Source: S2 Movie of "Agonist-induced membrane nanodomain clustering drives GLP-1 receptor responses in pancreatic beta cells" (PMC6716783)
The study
The authors ask how the lipid make-up of the plasma membrane relates to the behaviour of the GLP-1 receptor, a G protein-coupled receptor and diabetes drug target, after it binds agonists such as exendin-4. They use pancreatic beta cell lines and other cultured cells.

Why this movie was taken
It is the drug-treated member of a pair; the other movie shows vehicle-treated cells. CHO cells stably expressing human GLP-1 receptor with an extracellular SNAP-tag were labelled for 30 min with the fluorescent probe SNAP-Surface 549, then treated for 1 h with 10 mM methyl-β-cyclodextrin, which extracts cholesterol from membranes, before addition of 100 nM exendin-4. Single panel, one channel shown in grey: the signal is the labelled receptor. Live confocal imaging at 37 °C; the methods give 10 min at 0.33 frames per second (about 3 s apart), starting immediately after exendin-4, which fits the 200 frames. No clock or scale bar is visible.

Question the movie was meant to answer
In cells pretreated with methyl-β-cyclodextrin, where is the labelled receptor after exendin-4 is added, and does its distribution or brightness change over time?

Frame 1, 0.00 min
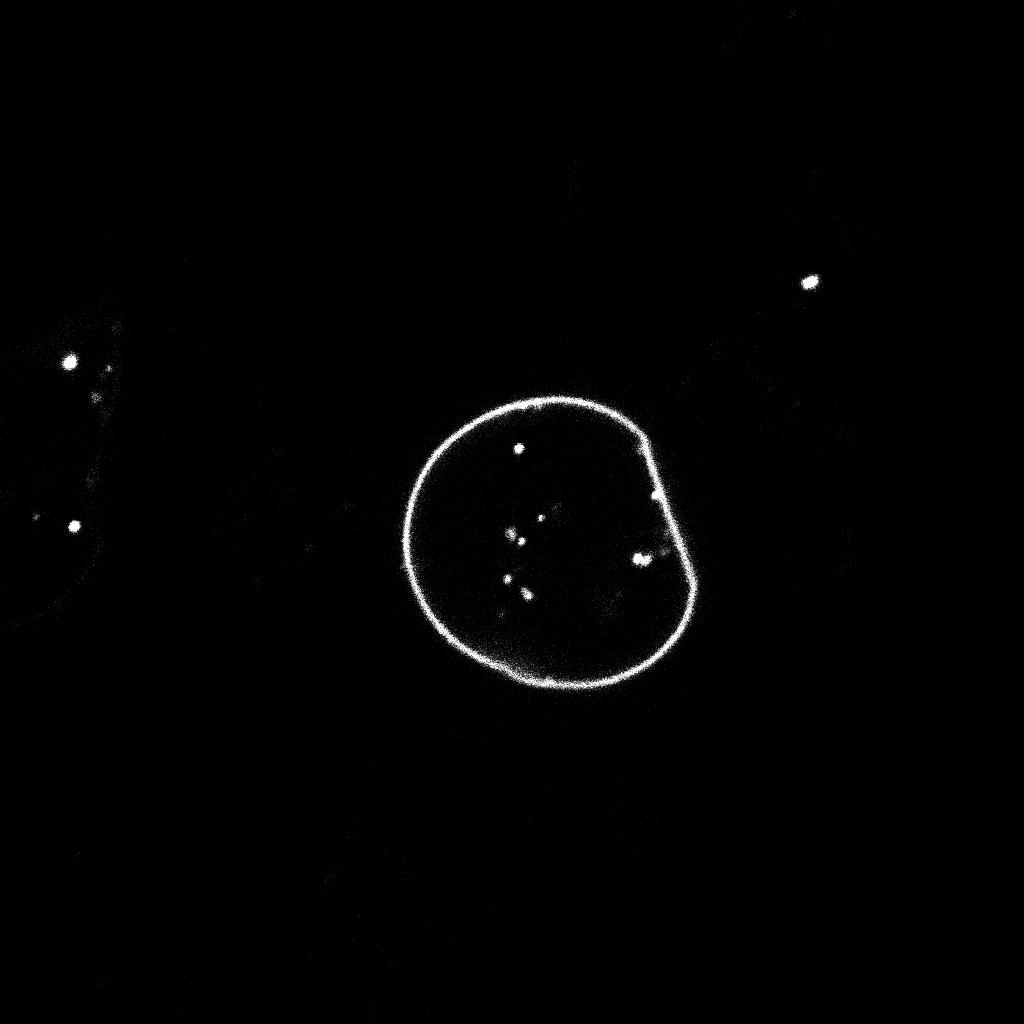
The GLP-1 receptor is a class B G protein-coupled receptor that sits in the plasma membrane, binds peptide agonists from outside, and signals mainly through Gαs to raise cAMP. In untreated cells, exendin-4 is known to drive rapid clustering and endocytosis of the receptor, much of it through clathrin-coated pits, so surface receptor moves into endosomes within minutes. Cholesterol supports ordered membrane nanodomains and the membrane bending that pit formation needs; here methyl-β-cyclodextrin has extracted it beforehand, to test whether agonist-bound receptor can still be gathered and taken in.

At the start of imaging, just after exendin-4, the central cell holds most of its labelled receptor at the surface, as a thin, nearly continuous rim without obvious clustering. A few puncta already lie inside. Because the SNAP probe is designed not to cross membranes, these are probably vesicles carrying receptor internalised during the labelling and cyclodextrin periods, before any agonist response could develop, though trapped free dye is possible. The cell is rounded, perhaps from the cyclodextrin, and its one straight side may be pressed against a poorly labelled neighbour. Another cell nearby has a barely detectable rim, suggesting much lower surface receptor, plus a few bright spots.

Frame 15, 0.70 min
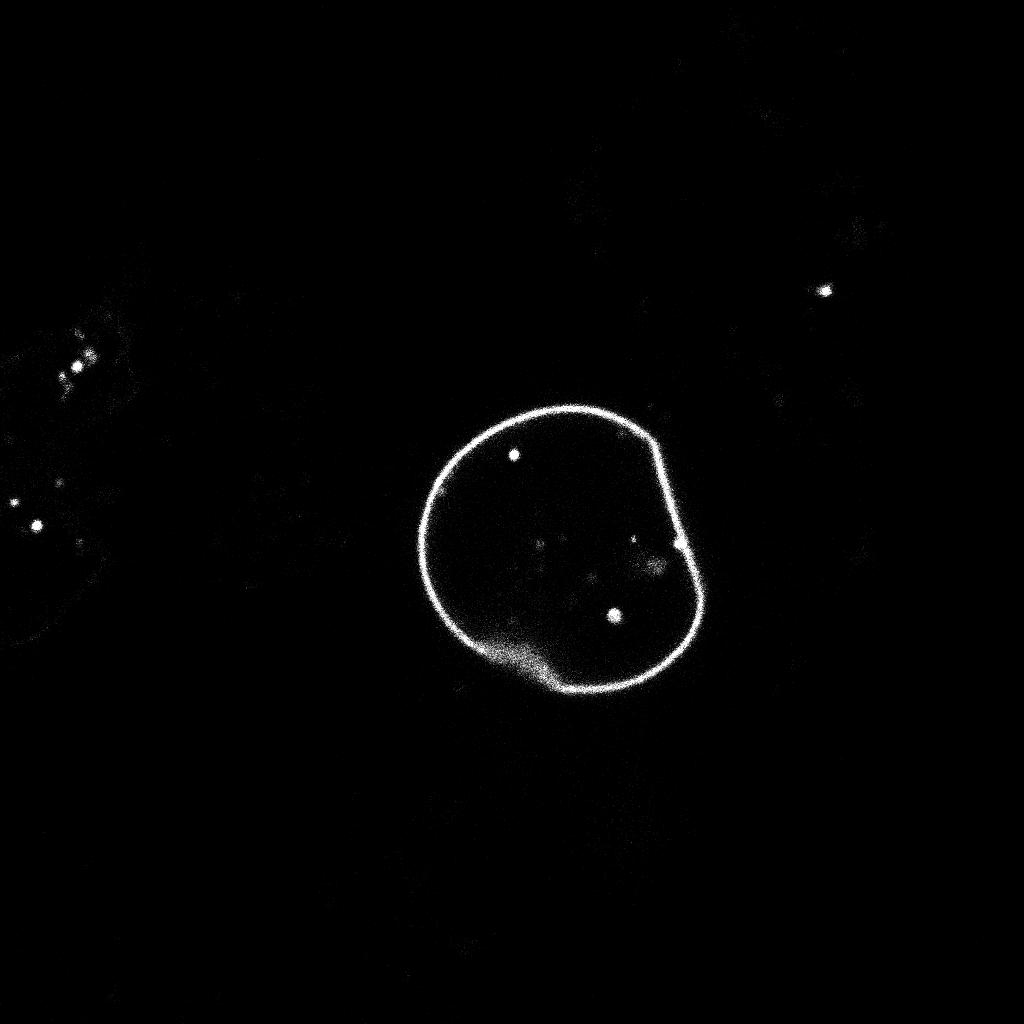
About 40 s into agonist exposure, the central cell still holds its GLP-1 receptor in a continuous, even surface rim, with no obvious loss or lasting clusters. That fits cholesterol loss hindering the gathering and uptake of bound receptor, but 40 s is early. The paired vehicle-treated cell differs from its first frame, with a beaded rim and many internal puncta, so the contrast may partly predate the agonist.

The preexisting vesicles are mobile. Several central puncta fade, and the bright spot beside the straight side spreads into a haze, while another spot deeper toward that side's lower end grows from a haze into a bright spot. Because gains and losses happen together and without visible budding from the rim, vesicles are probably moving through the optical section, perhaps helped by slight focus drift. Spots also touch the rim and leave it within seconds, which cannot be read as endocytosis.

One stretch of the lower membrane gradually broadens into a diffuse patch beside a shallow dent. The membrane there has probably tilted or folded, so the section cuts it obliquely. Receptor accumulation is less likely, since the patch is dimmer than the rim and not punctate.

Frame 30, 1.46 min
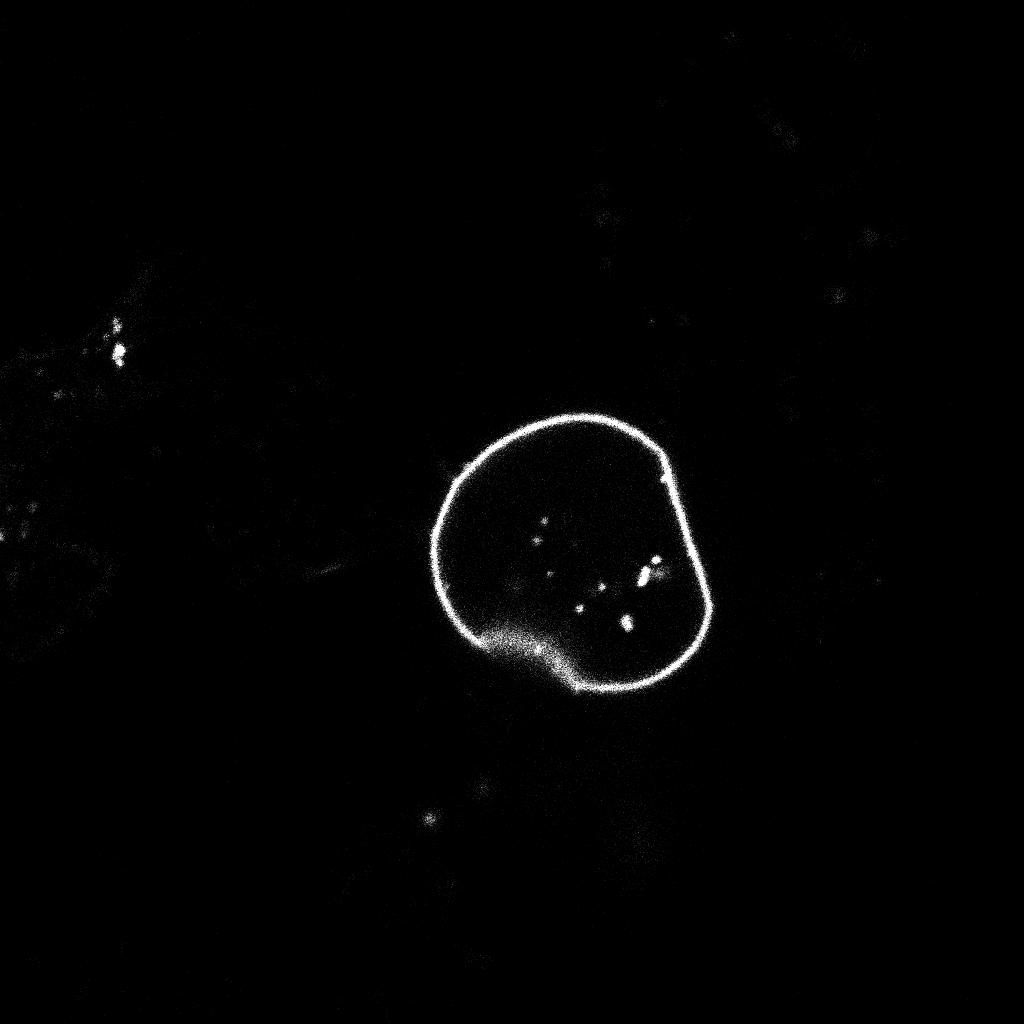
The cell still keeps its labelled GLP-1 receptor mainly in the plasma membrane about 90 s after exendin-4: the rim remains continuous, with no clear dimming. Inside, more vesicles are now in view. Several small central puncta sharpen and hold similar positions, while a bright group gathers near the straight side.

A spot on that side of the rim fades as the neighbouring group brightens, and another small spot appears higher up and persists. Limited uptake is therefore possible, but no spot can be followed from the rim inward. Puncta outside this cell also fade or appear over the same period, and the upper vesicle vanishes, so a shift in focus probably explains part of the apparent increase.

The lower dent deepens, and its diffuse patch now contains small spots. Obliquely sectioned membrane still fits best, but these could be small receptor clusters or vesicles beneath the membrane.

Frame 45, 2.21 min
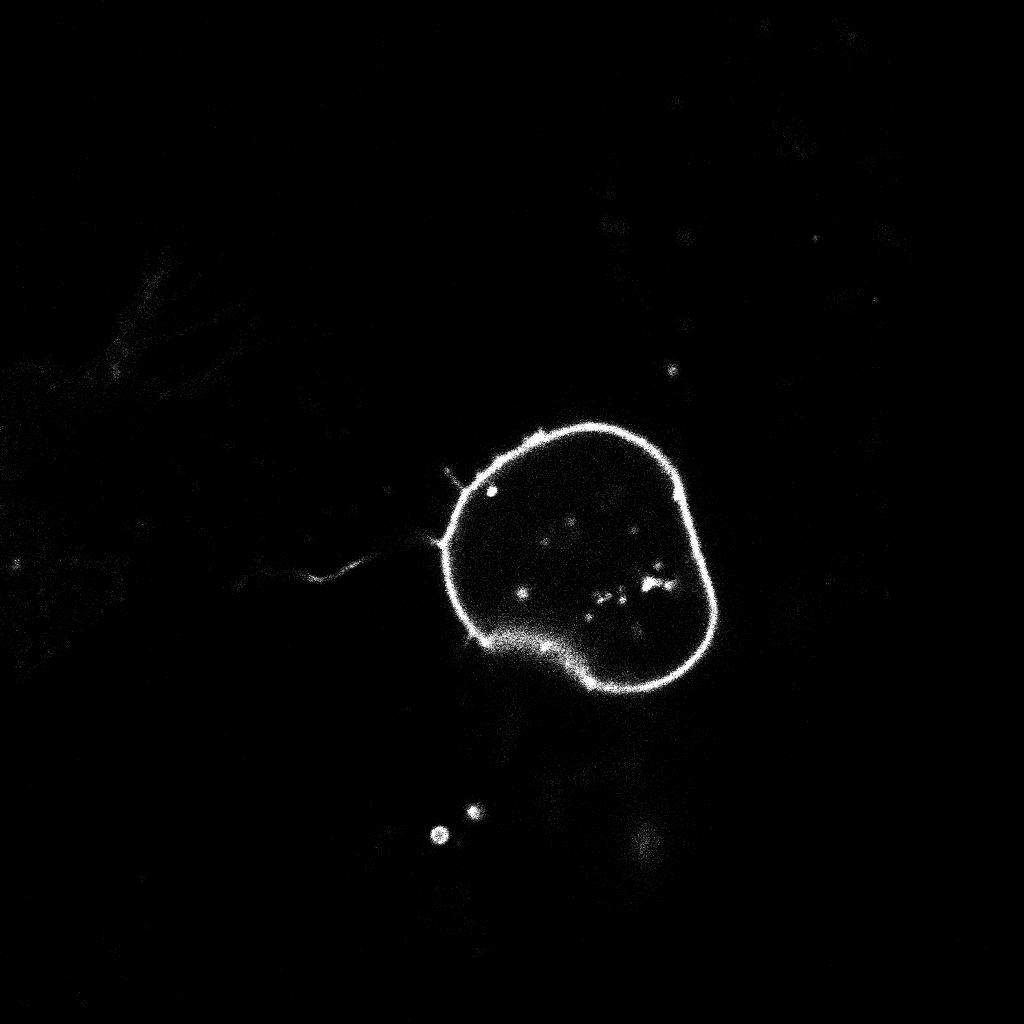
The cell still keeps most of its labelled GLP-1 receptor in the plasma membrane at just over 2 min, with a bright, unbroken rim. One spot is now a better candidate for uptake: it appears against the inner face of the upper-left rim, separates from it within about 12 s, then stays just beneath. It could be an endosome leaving the surface, but no pit is seen forming, and an older vesicle entering the section would look similar.

Focus is clearly shifting, since the neighbour's bright puncta give way to faint fibres as other structures sharpen, so changes in puncta cannot measure uptake. The shift also reveals receptor-bearing membrane in short projections from the rim and a long thin process beside the cell. These are probably filopodia or retraction fibres left as the cell rounded. Outside the cell, one spot resolves into a small ring, suggesting a membrane-bound vesicle or bleb with receptor in its membrane.

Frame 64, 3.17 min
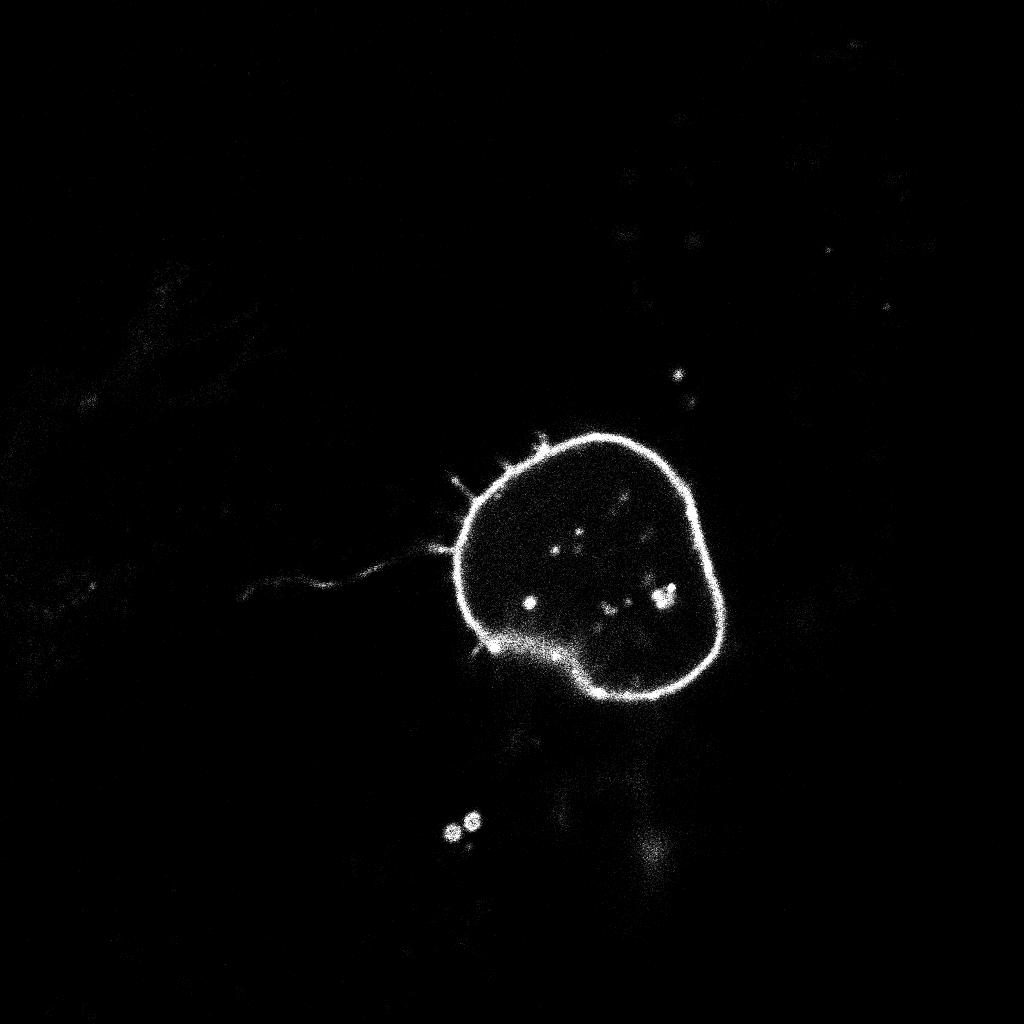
The central cell still keeps most of its GLP-1 receptor in the plasma membrane at just over 3 min, and the unbroken, bright rim gives no sign of wholesale uptake. This fits cholesterol loss hindering internalisation. Since the start, the cell's outline has lost about a sixth of its area and a faint haze has filled its interior. The section has probably moved toward a narrower level near the attached side, though some real shrinkage is possible.

The candidate endosome beneath the upper-left membrane does not move steadily inward. It touches the rim, separates, returns close to it, then lies deeper and is gone by 3.17 min, if these are all the same vesicle. Leaving the section is the simplest explanation; fusion with the membrane is possible but unseen. This back-and-forth weakens the case for fresh uptake. Near the straight side, bright vesicles draw together into a compact, lobed cluster, probably endosomes tethering or overlapping rather than gaining receptor from the surface.

The long process now joins the rim, supporting a filopodium or retraction fibre of this cell, and more short projections are visible. Outside, the second vesicle also resolves into a ring and moves close to the first.

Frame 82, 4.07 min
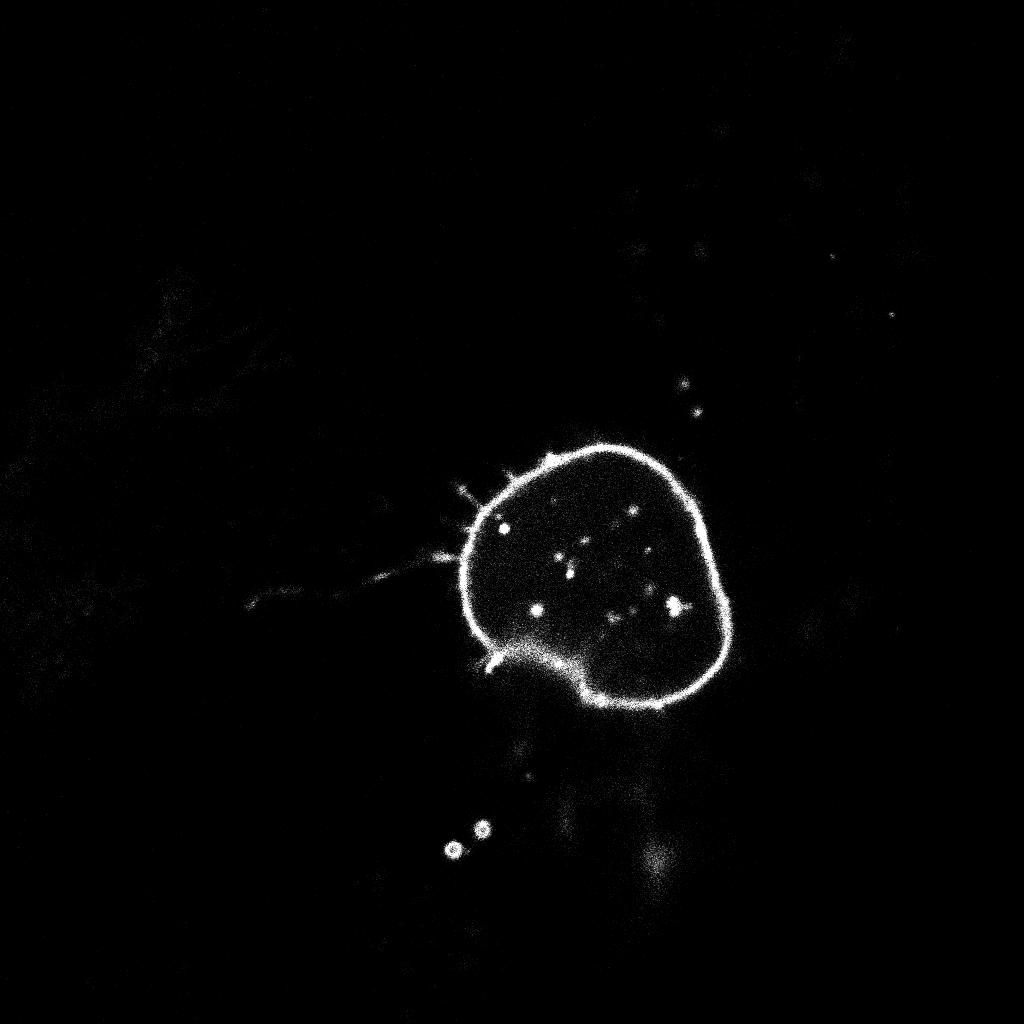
The central cell still keeps most of its GLP-1 receptor in the plasma membrane at about 4 min, with an unbroken rim of similar brightness. Continued retention becomes more telling as agonist exposure lengthens, and still fits impaired uptake after cholesterol extraction.

Receptor-bearing vesicles inside remain active. In the last 9 s, a bright vesicle appears just beneath the upper-left membrane, where only faint spots had come and gone, and a central punctum brightens sharply. Such abrupt gains suggest existing endosomes moving into the section rather than receptor gradually collecting from the rim. Fresh uptake near the membrane is possible, but no pit or detachment is seen. The cluster by the straight side keeps changing shape, briefly putting out a small lobe, which suggests loosely tethered or overlapping endosomes rather than one fused compartment.

At the lower-left corner, a short membrane projection thickens and brightens, probably by folding or tilting into the section. The two ring-shaped vesicles outside move apart, so their earlier approach did not lead to fusion.

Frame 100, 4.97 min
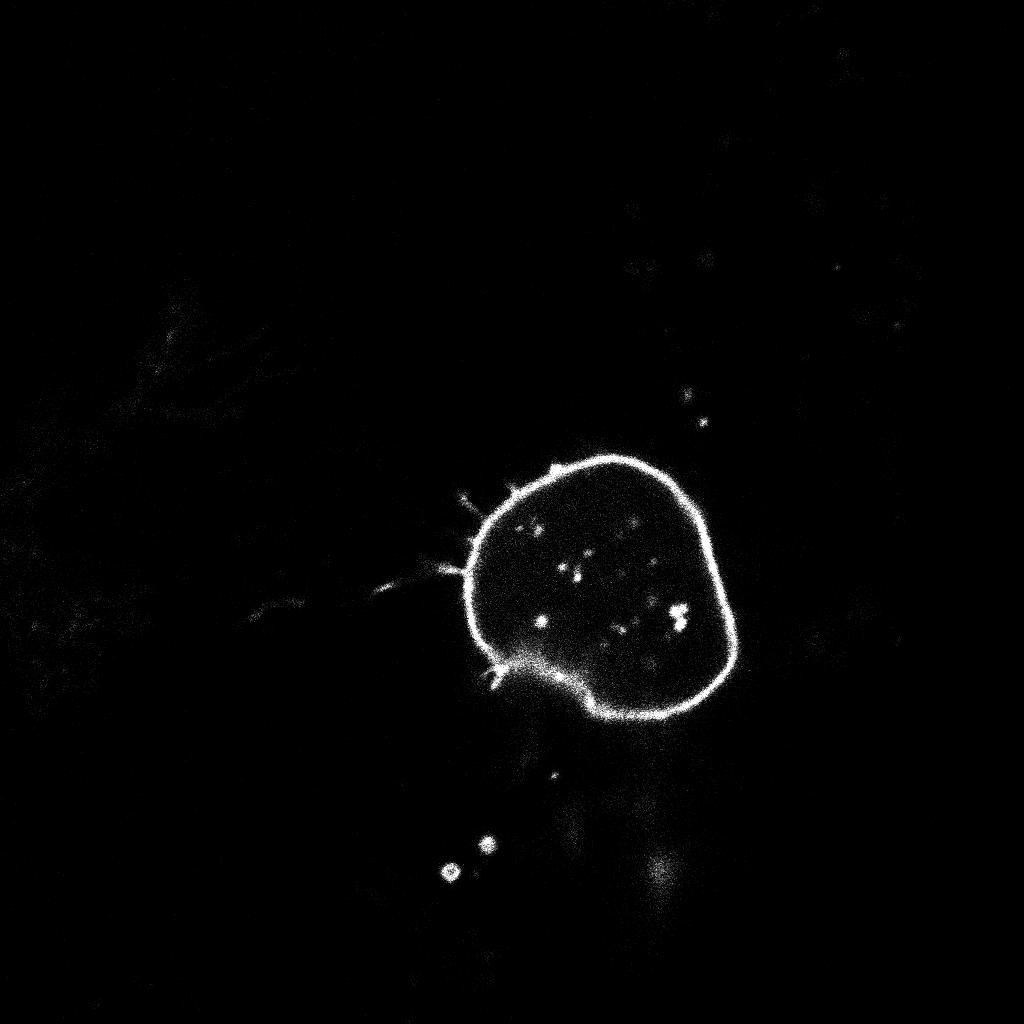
The cell still holds most of its GLP-1 receptor in the plasma membrane after nearly 5 min of exendin-4, with a continuous rim and no new clusters along it. This extends the case that cholesterol extraction hinders uptake, although the rim is bright enough to be near saturation, so a modest loss could be hidden.

Internal receptor keeps redistributing. The bright vesicle beneath the upper-left membrane edges deeper between 4.22 and 4.32 min, and 3 s later a dimmer spot lies deeper still. This may be one endosome carried inward and leaving focus, since the steps run the same way, but replacement by another entering the section is also possible. It was already clear of the rim, so even a true inward run would not show fresh uptake. Small spots then appear between it and the rim, with no visible budding. The cluster by the straight side loosens into distinct lobes, strengthening the view that it is several tethered endosomes.

The lower-left projection now looks forked, so it may be more than one filopodium or retraction fibre. The two outside vesicles approach, then separate again, as expected of loose particles diffusing.

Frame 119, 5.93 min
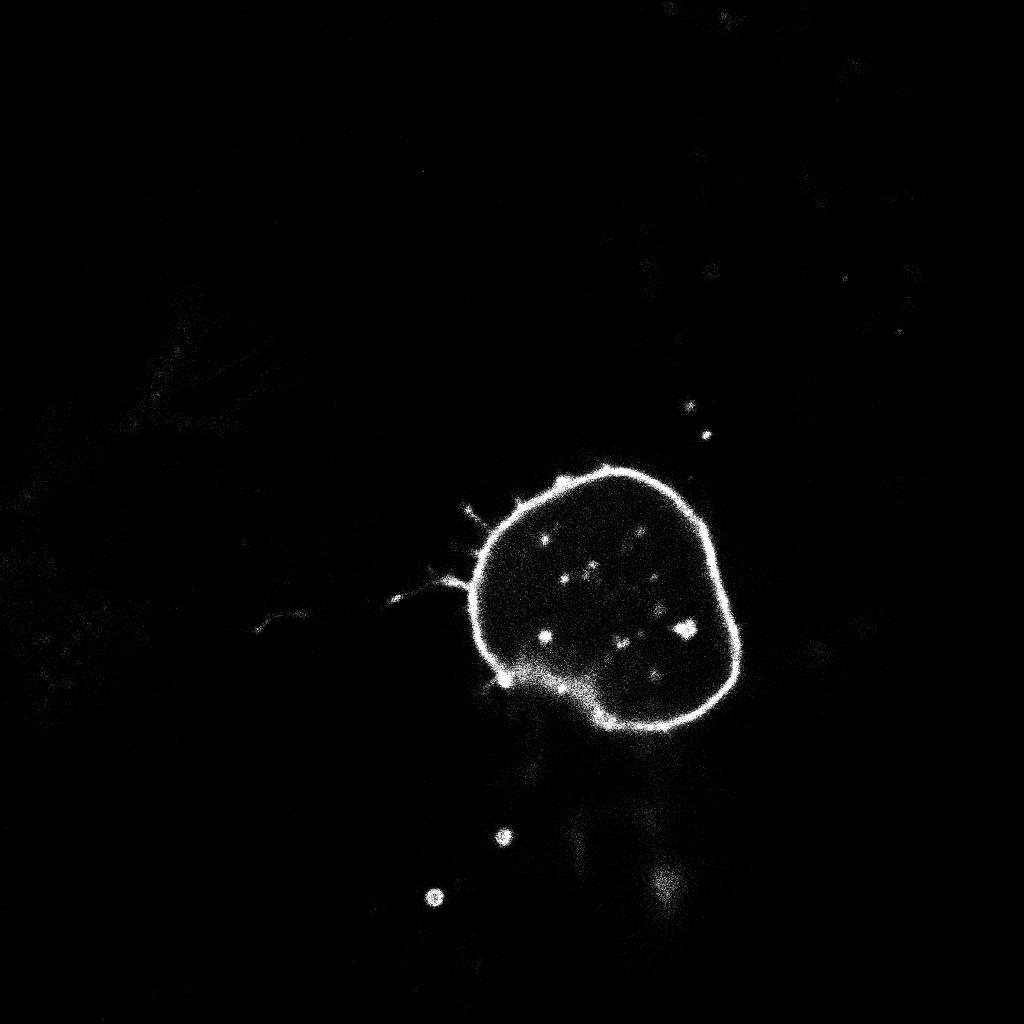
The cell keeps its GLP-1 receptor mainly in the plasma membrane almost 6 min into exendin-4: the rim stays continuous, without new clusters, and the set of internal puncta does not grow over this minute. If uptake were brisk, endosomes should be accumulating by now, so their steady number supports impaired internalisation more directly than the near-saturated rim can. Slow uptake, or uptake outside this section, remains possible.

Existing vesicles keep rearranging. The two-lobed cluster near the straight side becomes a rounder group of several lobes between 5.28 and 5.63 min, then changes outline again, as expected of tethered endosomes shifting or joining; fusion cannot be resolved. One central punctum disappears, returns and fades again, so it is probably crossing the section. A vesicle beneath the lower-left membrane barely moves relative to the cell, suggesting it is anchored or confined.

The thicker arm of the forked lower-left projection shortens into a compact bright spot at the rim by about 5.7 min, while the thin arm remains. The thick arm has probably folded or retracted, concentrating membrane there rather than forming an endocytic cluster.

